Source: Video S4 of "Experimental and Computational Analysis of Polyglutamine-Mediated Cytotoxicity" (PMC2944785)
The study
The authors use live-cell imaging and stochastic computer modelling to study how an expanded polyglutamine protein, the proteasome, the stress kinase p38MAPK and reactive oxygen species relate to each other in cultured cells.

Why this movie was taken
It is the proteasome inhibitor condition, to be compared with untreated cells. Human U87MG glioblastoma cells were transfected with one bicistronic construct encoding HttQ103-YFP (a huntingtin fragment with 103 glutamines; its YFP signal shows where the protein is, spread out or concentrated) and mRFPu (red, a short-lived reporter normally degraded by the proteasome, so its level reports on proteasome function). Proteasome Inhibitor I (25 µM) was added 24 h after transfection. Single panel: merged YFP and RFP channels, no brightfield. Widefield, 10× objective, one image every 10 min, stated to run from 24 to 48 h after transfection (the file's 137 frames would cover slightly less). No printed clock or scale bar.

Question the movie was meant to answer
With the proteasome inhibitor present, do the distribution of the YFP protein, the level of the red reporter and the state of the cells change over time, and if so how and when?

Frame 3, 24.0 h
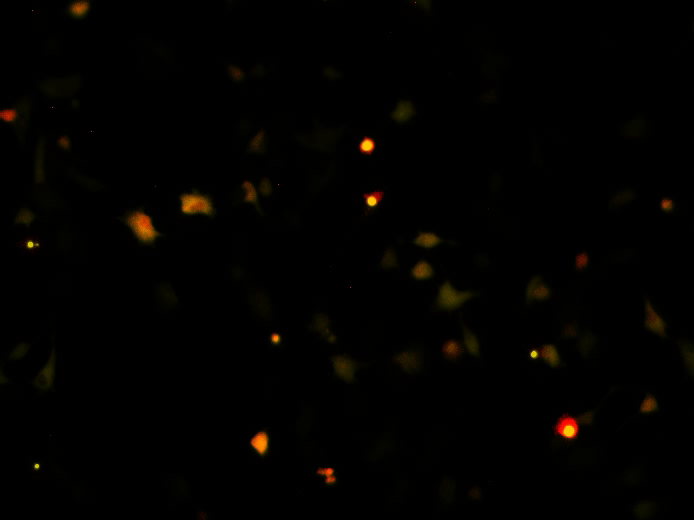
Each visible glioblastoma cell is making two proteins from one bicistronic message: HttQ103-YFP, whose long polyglutamine tract makes it prone to aggregate, and mRFPu, which a healthy proteasome destroys almost as fast as it is made. Soluble huntingtin fragment fills the cell. Once an aggregate nucleates, it can recruit the soluble protein into a compact inclusion. Proteasome inhibitor has only just been added, so this frame is close to a baseline. Blocking degradation should let mRFPu build up and may raise soluble HttQ103 enough to favour nucleation, while also stressing the cells.

Most expressing cells still hold HttQ103-YFP in diffuse form, filling spread or spindle-shaped bodies, mostly with modest mRFPu. Their brightness varies widely, probably because transient transfection delivers unequal plasmid doses, and untransfected cells are invisible here. A few cells have already formed inclusions. In the close-up, one rounded cell has a dense YFP focus surrounded by intense mRFPu, suggesting that its proteasome was already failing or overloaded, although high expression could contribute. Other compact YFP foci have little mRFPu or diffuse YFP around them, so inclusions and reporter accumulation do not always coincide. These need not be remnants of dead cells: in the companion brightfield version of this field, at least two such foci at far left sit inside spread cells.

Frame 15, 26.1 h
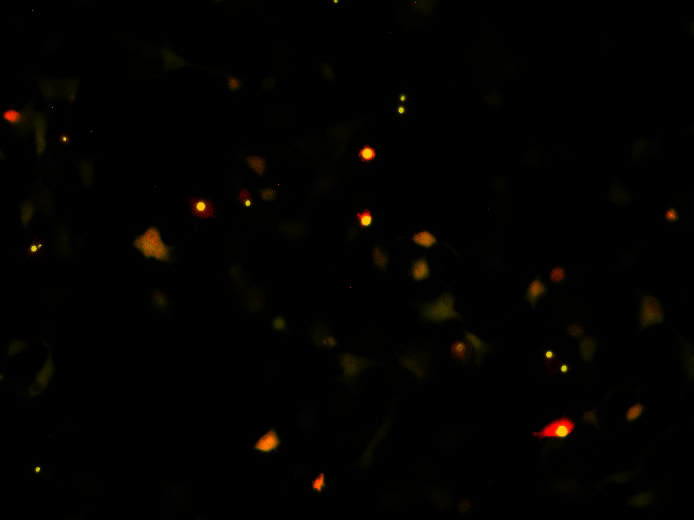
Inclusion formation behaves like a nucleation-limited switch: HttQ103-YFP stays soluble until an aggregate seeds, then the cell's diffuse pool collapses onto it within tens of minutes. A bright spread cell left of centre and a dimmer one near the top seed together: both have foci inside still-diffuse bodies at 24.2 h and have largely converted by 24.4 h. The dimmer cell forms two foci, probably from separate seeds. A cell right of centre follows between 24.4 and 24.7 h, the bright cell's smaller neighbour at about 24.7 h, and a cell at far left by 26.1 h. An equally bright neighbour remains diffuse, so dose alone does not set the timing.

Converted cells are left with little diffuse YFP, so an isolated focus can mark a living cell; in the companion brightfield version, the cell right of centre stays spread around its new inclusion. The strongly mRFPu-positive inclusion cell elongates, so it is still alive. One small rounded cell loses its mRFPu and much of its YFP between 24.9 and 25.3 h without a diffuse pool collapsing, probably by membrane rupture.

mRFPu has not risen generally yet. Converted cells also lose red signal, through co-capture or because YFP bleed-through had inflated it.

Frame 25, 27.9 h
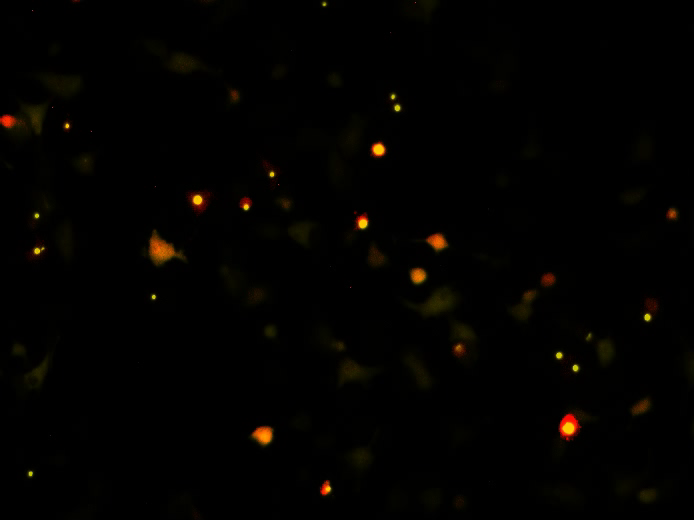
More cells are crossing the nucleation threshold, and they span a wide range of HttQ103 levels. A dim cell below the large bright cell at left condenses its YFP into a focus by about 26.7 h, as does a moderately bright cell in the upper left-centre. A far-left cell follows from 27.6 h, then a cell near the right margin and one at the bottom by 27.9 h. The brightest diffuse cell has still not converted, which fits chance seeding, though the inhibitor may be raising the odds.

The right-margin cell keeps a faint mRFPu body beside its new focus, so at least some reporter is not captured by the inclusion. Bleed-through cannot explain all of its red signal.

The strongest mRFPu cell withdraws its process by 26.5 h, then rounds up with a ragged edge. This suggests stress or early blebbing, but it keeps its reporter, so its membrane is probably intact. A diffuse cell near the centre also rounds and brightens by 27.9 h. Elsewhere mRFPu shows no clear general rise.

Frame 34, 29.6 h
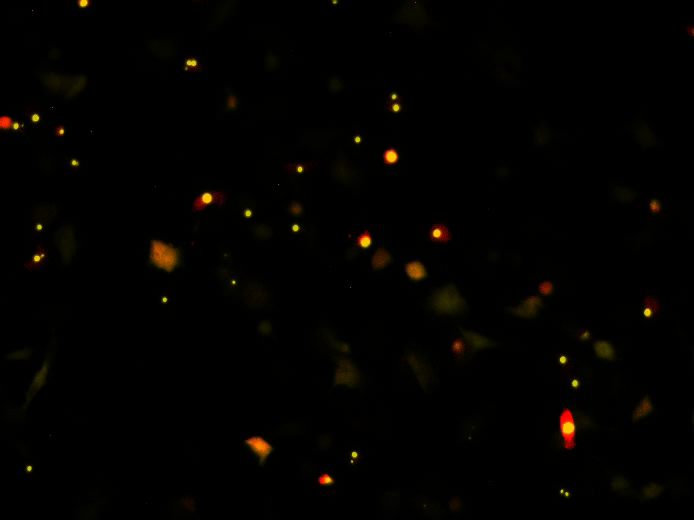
Nucleation continues across the population: about ten more cells collapse their HttQ103-YFP into inclusions. One dim cell near the centre is caught midway. A pinpoint appears inside its still-diffuse body at 29.0 h, and by 29.4 h the pool is gone and the focus is bright, as expected if a seed grows by recruiting soluble protein. An upper-left cell forms paired foci by 28.7 h. The three brightest diffuse cells still hold out, so expression level remains a poor predictor of timing.

A bright cell right of centre converts by 29.0 h but keeps a dim mRFPu body, again showing that the reporter is not fully captured. By contrast, an inclusion cell at left-centre abruptly loses its mRFPu body between 28.7 and 29.0 h while its focus persists. Membrane rupture is likely, so isolated foci can be either living cells or remnants.

The strongest mRFPu cell stretches into a spindle again by 29.6 h, so its earlier rounding was reversible rather than the start of death. mRFPu still shows no general rise.

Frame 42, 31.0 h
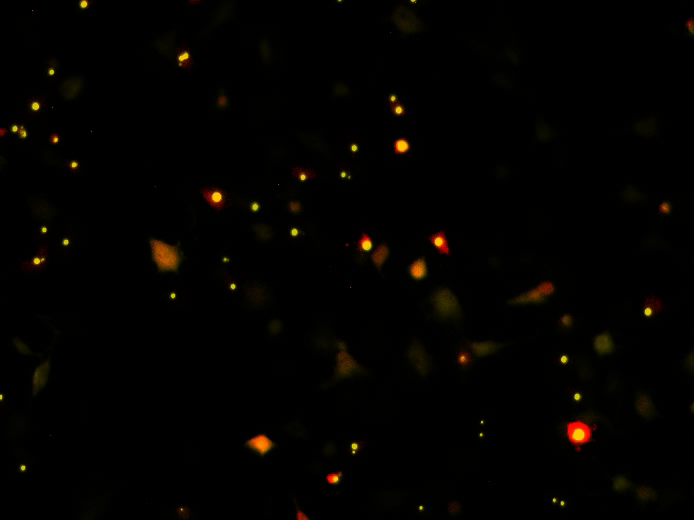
Seeding continues mainly in dim cells. Near the centre, one faint cell's diffuse HttQ103-YFP gives way to a focus with a small companion by 30.3 h, and a far-left cell converts by 30.8 h. In another dim cell right of centre, two pinpoints brighten between 29.6 and 30.1 h and stay separate, as expected if two seeds share a small pool. The three brightest diffuse cells still have no inclusion, so chance, or some difference in cell state, outweighs dose.

A rounded, mRFPu-rich cell nearby has only a small, gradual focus and keeps its diffuse halo. This may be slow, partial conversion, but the thick centre of a rounded cell could look the same.

The first convincing mRFPu rise comes in the inclusion cell right of centre, whose dim body becomes clearly brighter by 31.0 h. This fits failing degradation, though some brightening may come from the cell contracting. It is not yet population-wide. The strongest mRFPu cell rounds again by 30.1 h and has small protrusions, possibly blebs, by 31.0 h, but keeps its reporter.

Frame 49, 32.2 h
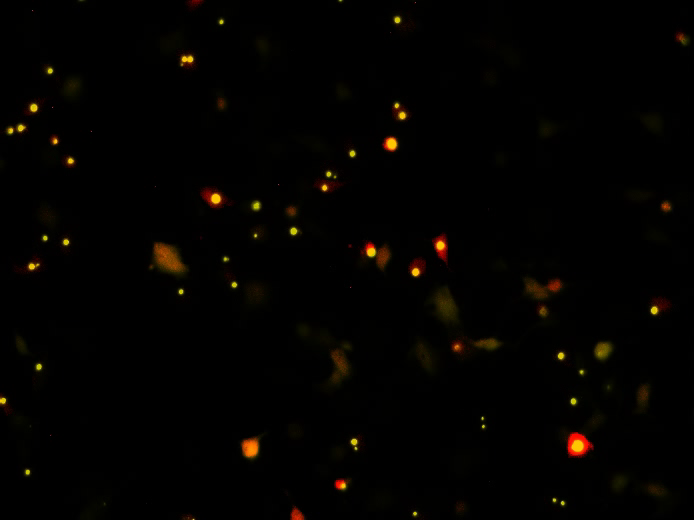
One of the three brightest holdouts finally seeds. Near the centre, its HttQ103-YFP has a focus at one edge of a still-filled body at 31.2 h, and by 31.3 h the diffuse pool has collapsed onto it. The cell keeps an mRFPu body, so the reporter again stays largely outside the inclusion. High expression therefore delays nothing permanently, and its seed probably just formed late.

Dim cells convert too: one at the top by about 31.5 h, a far-left spindle cell by 31.9 h, and one left of centre and another near the right by 32.1–32.2 h. A small rounded cell right of centre instead gains a weak focus while retaining its halo, through slow conversion or simply its thickness.

The brightest left cell stays diffuse, as does the lower one, which retracts its points and rounds without seeding, so rounding and aggregation are separable. The strongest mRFPu cell keeps its reporter while protrusions come and go. The field's total mRFPu is now about 1.5 times its 24 h level. The strongest cell supplies only part of this, so accumulation is no longer confined to that cell, though many inclusion cells stay dim.

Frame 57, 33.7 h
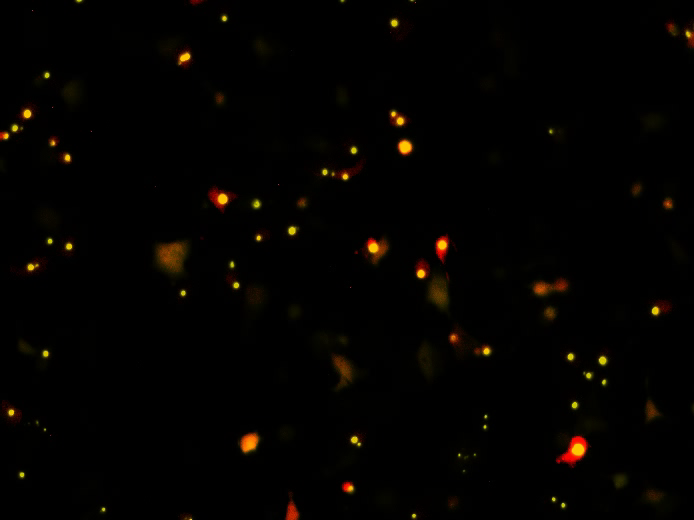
HttQ103-YFP continues to switch from soluble to aggregated, and the number of seeds now clearly differs between cells. A moderately bright cell at lower right shows a focus inside its diffuse body at 32.4 h and is compact by 32.8 h. A spindle cell right of centre shortens first, then condenses its pool between 33.1 and 33.5 h, leaving a small mRFPu-positive body beside the inclusion. By contrast, two very dim regions, at far left by 33.0 h and near the bottom by 33.7 h, develop scattered tiny foci. This probably reflects several seeds competing for little soluble protein.

The mRFPu-rich rim of the large inclusion cell above centre thins at about 32.4 h, but a narrow crescent remains at 32.6–33.1 h, so tight rounding fits better than rupture. Another inclusion cell nearby extends an mRFPu-filled process, so inclusions do not prevent active shape change.

The brightest left cell and its lower neighbour remain diffuse. The strongest mRFPu cell re-extends a broad protrusion. Across the field, total mRFPu is now about 1.7 times its 24 h level and clearly positive bodies have nearly doubled, partly because cells enter at the edges. Reporter is therefore accumulating in many cells, although many other inclusion cells stay dim.

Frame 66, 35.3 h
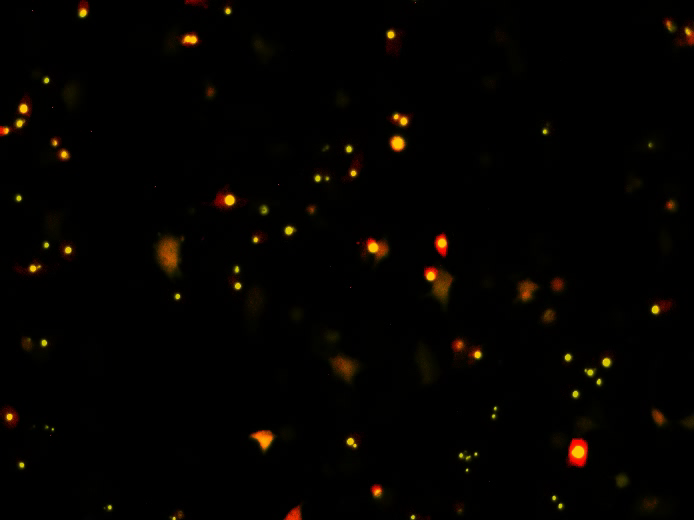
HttQ103-YFP nucleation continues, now in cells holding very little soluble protein. A very dim cell at upper right gathers its pool into a small focus by about 35.1 h. A faint one above centre has shown a weak, elongated focus since about 34.4 h, and it slowly sharpens as the surrounding body fades. The scattered foci near the bottom brighten but stay separate, supporting several seeds sharing one small pool.

mRFPu now becomes clearer in several inclusion cells, including one right of centre, one at top centre and one at lower far left. The field's total reaches about 1.8 times its 24 h level by 34.6 h and then levels off. This suggests that degradation is failing more widely, although the cell right of centre also contracts, which concentrates its reporter. Many other inclusion cells show little red, so the response is still uneven.

The brightest left cell narrows without seeding. Its lower neighbour spreads into points again, so its rounding was reversible. The strongest mRFPu cell withdraws its protrusion and compacts, yet keeps its reporter. A small inclusion cell near the bottom moves sideways with its mRFPu, consistent with a living, motile cell.

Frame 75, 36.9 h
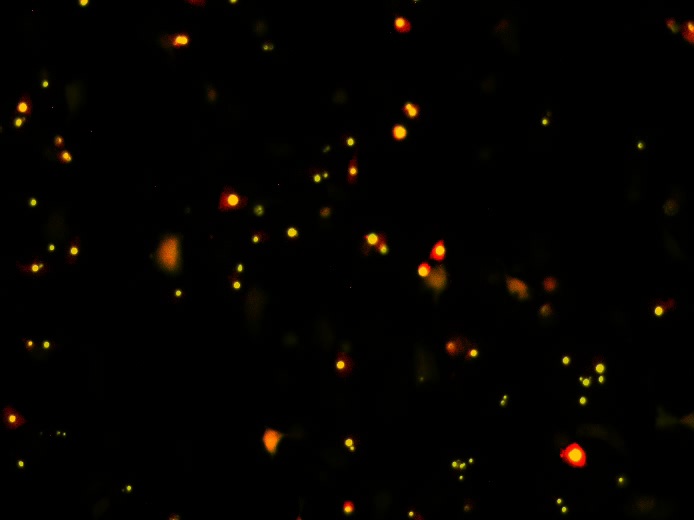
HttQ103-YFP nucleation has not run down: about five more cells convert. The moderately bright diffuse cell below centre collapses its pool into one focus between 35.5 and 35.8 h, leaving an mRFPu body. Beside the central inclusion cell, a diffuse neighbour shows a faint seed at 35.5 h and has a distinct focus by 35.8 h. A far-left cell converts by about 35.8 h, and two dim cells, at upper left-centre (paired foci) and lower right, by about 36.2 h. Another dim cell shows a pinpoint in its still-diffuse body at 36.9 h, probably a new seed.

mRFPu strengthens around the top-centre inclusion as that cell compacts, so accumulation and concentration cannot be separated. The central inclusion cell instead loses its intense mRFPu crescent, leaving a dim halo, perhaps through spreading or partial leakage. The field's total mRFPu holds steady over this interval, so reporter loads are diverging between cells rather than rising together. The brightest left cell and its pointed lower neighbour remain diffuse, and the strongest mRFPu cell still keeps its reporter.

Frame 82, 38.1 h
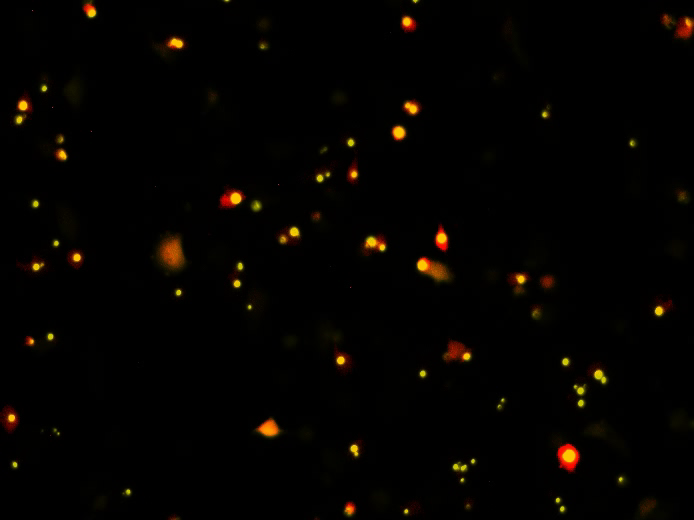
HttQ103-YFP keeps switching to inclusions, in dim and moderately bright cells alike. The pinpoint suspected at 36.9 h below centre was a true seed: it brightens by 37.1 h, the diffuse body is gone by 37.3 h, and the focus grows further by 37.6 h. A brighter cell right of centre converts at 37.3–37.6 h, leaving an mRFPu body, and a faint left-centre cell seeds at about 37.8 h as its body fades. The brightest left cell and its lower neighbour remain diffuse while changing shape.

mRFPu intensifies beside the large inclusion above left-centre, but that body also contracts. The strongest mRFPu cell keeps its reporter. A small inclusion cell left of centre migrates toward a neighbour with its focus, so it is probably alive.

The rounded mRFPu-rich cell with a gradual focus flattens and its focus weakens, which supports cell thickness as part of that signal. A dim spindle at the right margin loses its signal by 37.3 h without a focus; rupture or leaving view are both possible.

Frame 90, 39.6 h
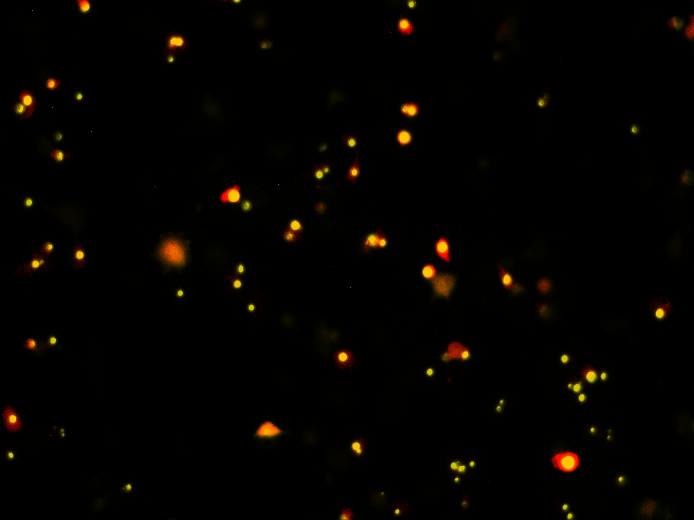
HttQ103-YFP is still nucleating, now mostly in cells with very little soluble protein. Just above the strongest mRFPu cell, a faint elongated cell shows a pinpoint in its diffuse body by 38.9 h. By 39.4 h the pool has given way to a distinct focus, with tiny companions by 39.6 h, as expected if several seeds share little material. A faint upper-left cell and the dim neighbour of the paired-focus cell convert by about 38.9 h. A pinpoint in a dim cell near the bottom is probably another new seed.

Right of centre, a large-inclusion cell and its diffuse neighbour draw apart, and the neighbour is still unseeded. Contact has therefore not visibly spread aggregation here, which favours seeding within each cell.

The brightest left cell rounds but stays diffuse, as does its lower neighbour. The strongest mRFPu cell puts out short protrusions, then lengthens, retaining its reporter. mRFPu becomes clearer around one upper-left inclusion by 38.7 h. The field's total is about 1.9 times its 24 h level but is concentrated in some 30 bright bodies, so the response remains uneven.

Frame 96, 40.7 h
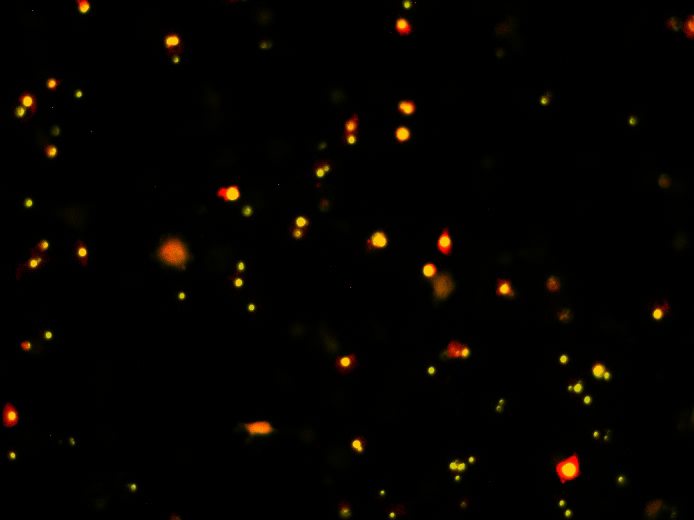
HttQ103-YFP is still seeding where little soluble protein remains. The suspected pinpoint in the dim cell near the bottom was real: it becomes a distinct focus early in this interval, and its body fades. Right of centre, two dim rounded cells that had been smooth turn granular by about 40.5 h, and the lower one also dims. Several small aggregates sharing one pool would explain this, but shrinkage or early breakdown of the cells could look similar.

Inclusion-bearing cells remain active. One above centre migrates past its neighbour carrying its focus, and another right of centre draws in its process, then grows short points. In the central pair the inclusions pack into one mass by 40.7 h, through fusion or simple overlap.

mRFPu still diverges between cells. The large inclusion at lower right has its mRFPu halo shrink steadily from 39.9 to 40.7 h while the focus persists. Gradual loss fits the cell shrinking behind its inclusion, or slow leakage, better than sudden rupture. The strongest mRFPu cell turns angular but keeps its reporter. The brightest left cell and its lengthening lower neighbour stay diffuse, as does the cell abutting an inclusion right of centre.

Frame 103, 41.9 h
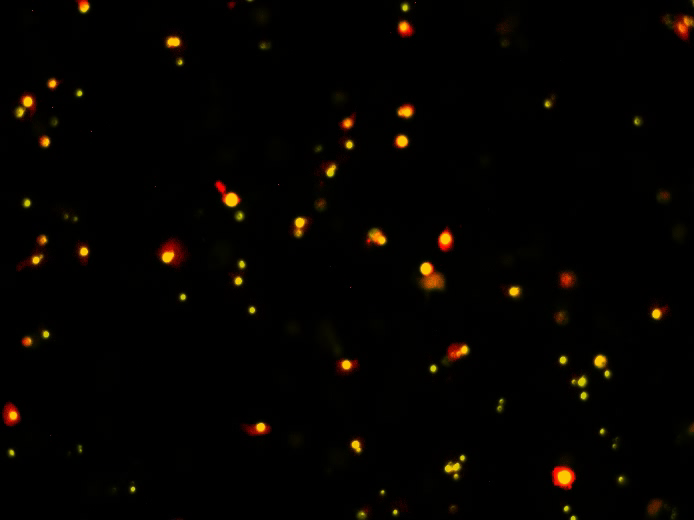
Two long-standing bright holdouts finally nucleate, nearly together. The brightest left cell is still filled with soluble HttQ103-YFP at 41.2 h, has a focus at one edge of its diffuse body by 41.6 h, and has lost most of the pool to it by 41.7 h. Its lower neighbour goes from diffuse spindle to compact inclusion between 41.2 and 41.6 h. They are well separated, so the timing is probably coincidence. After 17 h of waiting, collapse takes under half an hour, and both keep an mRFPu body, so the reporter stays largely soluble. A very dim far-left cell also gains two tiny foci.

The cell abutting an inclusion right of centre contracts but stays diffuse. Of the two granular cells, the upper gains mRFPu and both persist, making breakdown less likely. A nearby inclusion cell loses most of its mRFPu halo, while the strongest mRFPu cell rounds and keeps its reporter. The central foci separate again, so their earlier packing was probably overlap, not fusion.

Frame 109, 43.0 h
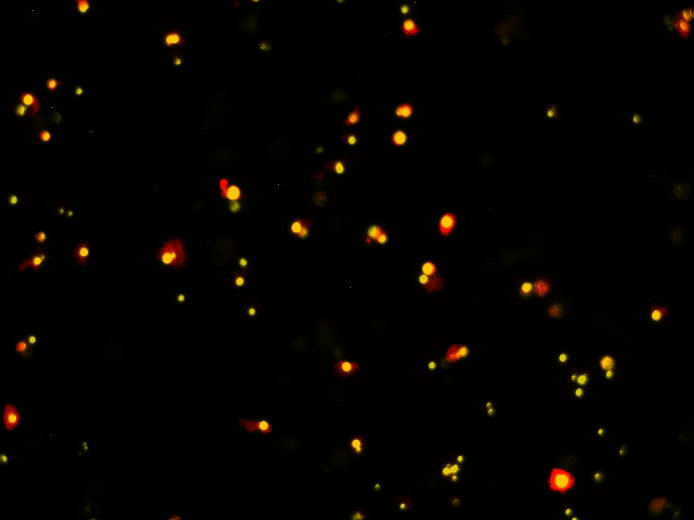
The diffuse cell abutting an inclusion right of centre finally nucleates. Its HttQ103-YFP is still spread through the body at 42.4 h. A pinpoint appears at one edge by 42.6 h, and by 42.8 h the focus is distinct and the body has lost most of its YFP, leaving dim mRFPu. That body therefore contained reporter that was not captured. The seed forms close to the neighbour's inclusion, so contact transfer cannot be excluded. However, it arises as a separate focus after hours of contact, so a chance internal seed remains the simpler reading.

The two granular cells persist. The upper one and a nearby inclusion cell move together until they adjoin, and the lower becomes more mRFPu-rich, which could reflect impaired degradation. Both are small, round and refractile in the companion brightfield version, so persistence does not show that they are healthy. Another inclusion cell, low and left of centre, trails an mRFPu-filled process behind its focus, consistent with active movement. The strongest mRFPu cell turns angular again and keeps its reporter. The field's total mRFPu is about twice its 24 h level, but unevenly shared.

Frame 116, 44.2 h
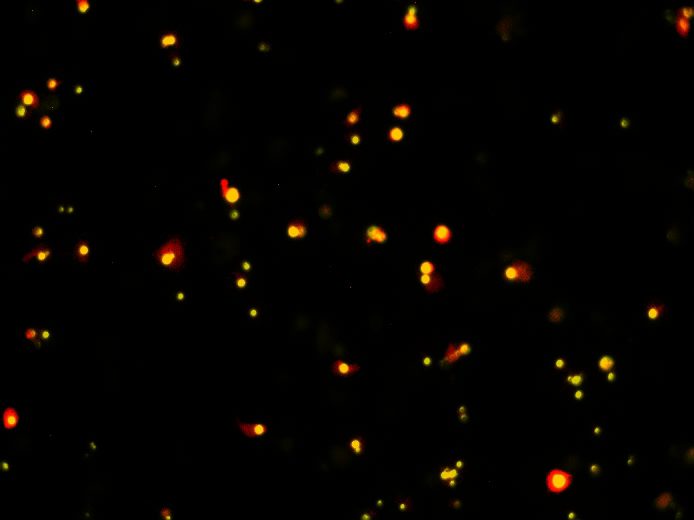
HttQ103-YFP shows no convincing new nucleation over this interval. Few clearly diffuse expressing cells remain, so the switch has probably slowed for lack of unconverted cells, though very dim ones could still seed.

Cell behaviour changes more than aggregation. Right of centre, the inclusion cell and the upper granular mRFPu-rich cell close their gap by 43.7 h, then shift together as a focus set in a broader, smoother mRFPu body. They may be overlapping, engulfing or fusing; widefield cannot tell. The lower granular cell persists but its mRFPu fades, so its earlier gain was not sustained.

Two small foci above the bottom inclusion cluster travel together, which suggests they share one dim, motile cell. Low and left of centre, the inclusion moves back toward its mRFPu-filled process as the process shortens, so that process was not simply a trailing tail. A large inclusion cell above rounds up, drawing its mRFPu into a rim. The strongest mRFPu cell rounds but keeps its reporter. The field's total mRFPu levels off at about twice its 24 h value, still unevenly shared between cells.

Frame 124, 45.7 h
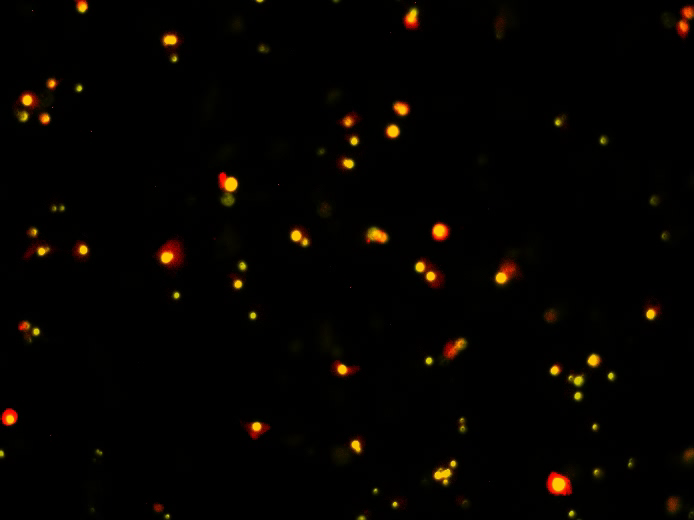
HttQ103-YFP aggregation is near its end in this population, and only very dim cells can still convert. Near the right margin, one faint smear of YFP gives way to a small focus between about 44.4 and 45.0 h, which then persists, so late seeding is plausible, although rounding or a return to focus could look the same. Another smear there shifts and sharpens by 45.7 h, which fits a drifting rounded cell at least as well as a new seed. Conversely, a small focus below the large left-centre inclusion becomes a broad, dim disc. Defocus as the cell lifts is more likely than the aggregate dissolving.

The cells carrying inclusions remain active. The low left-centre cell withdraws its mRFPu-filled process, is compact by 45.5 h, then spreads into a triangle. The joined pair right of centre still moves together with its focus at one edge, leaving fusion unresolved. A small inclusion cell in the right-hand cluster shifts and gains mRFPu by 45.5 h, through accumulation or contraction. In the double-focus cells near the centre, the upper one loses much of its halo, by flattening or leakage. The strongest mRFPu cell keeps its reporter, and the response remains uneven.

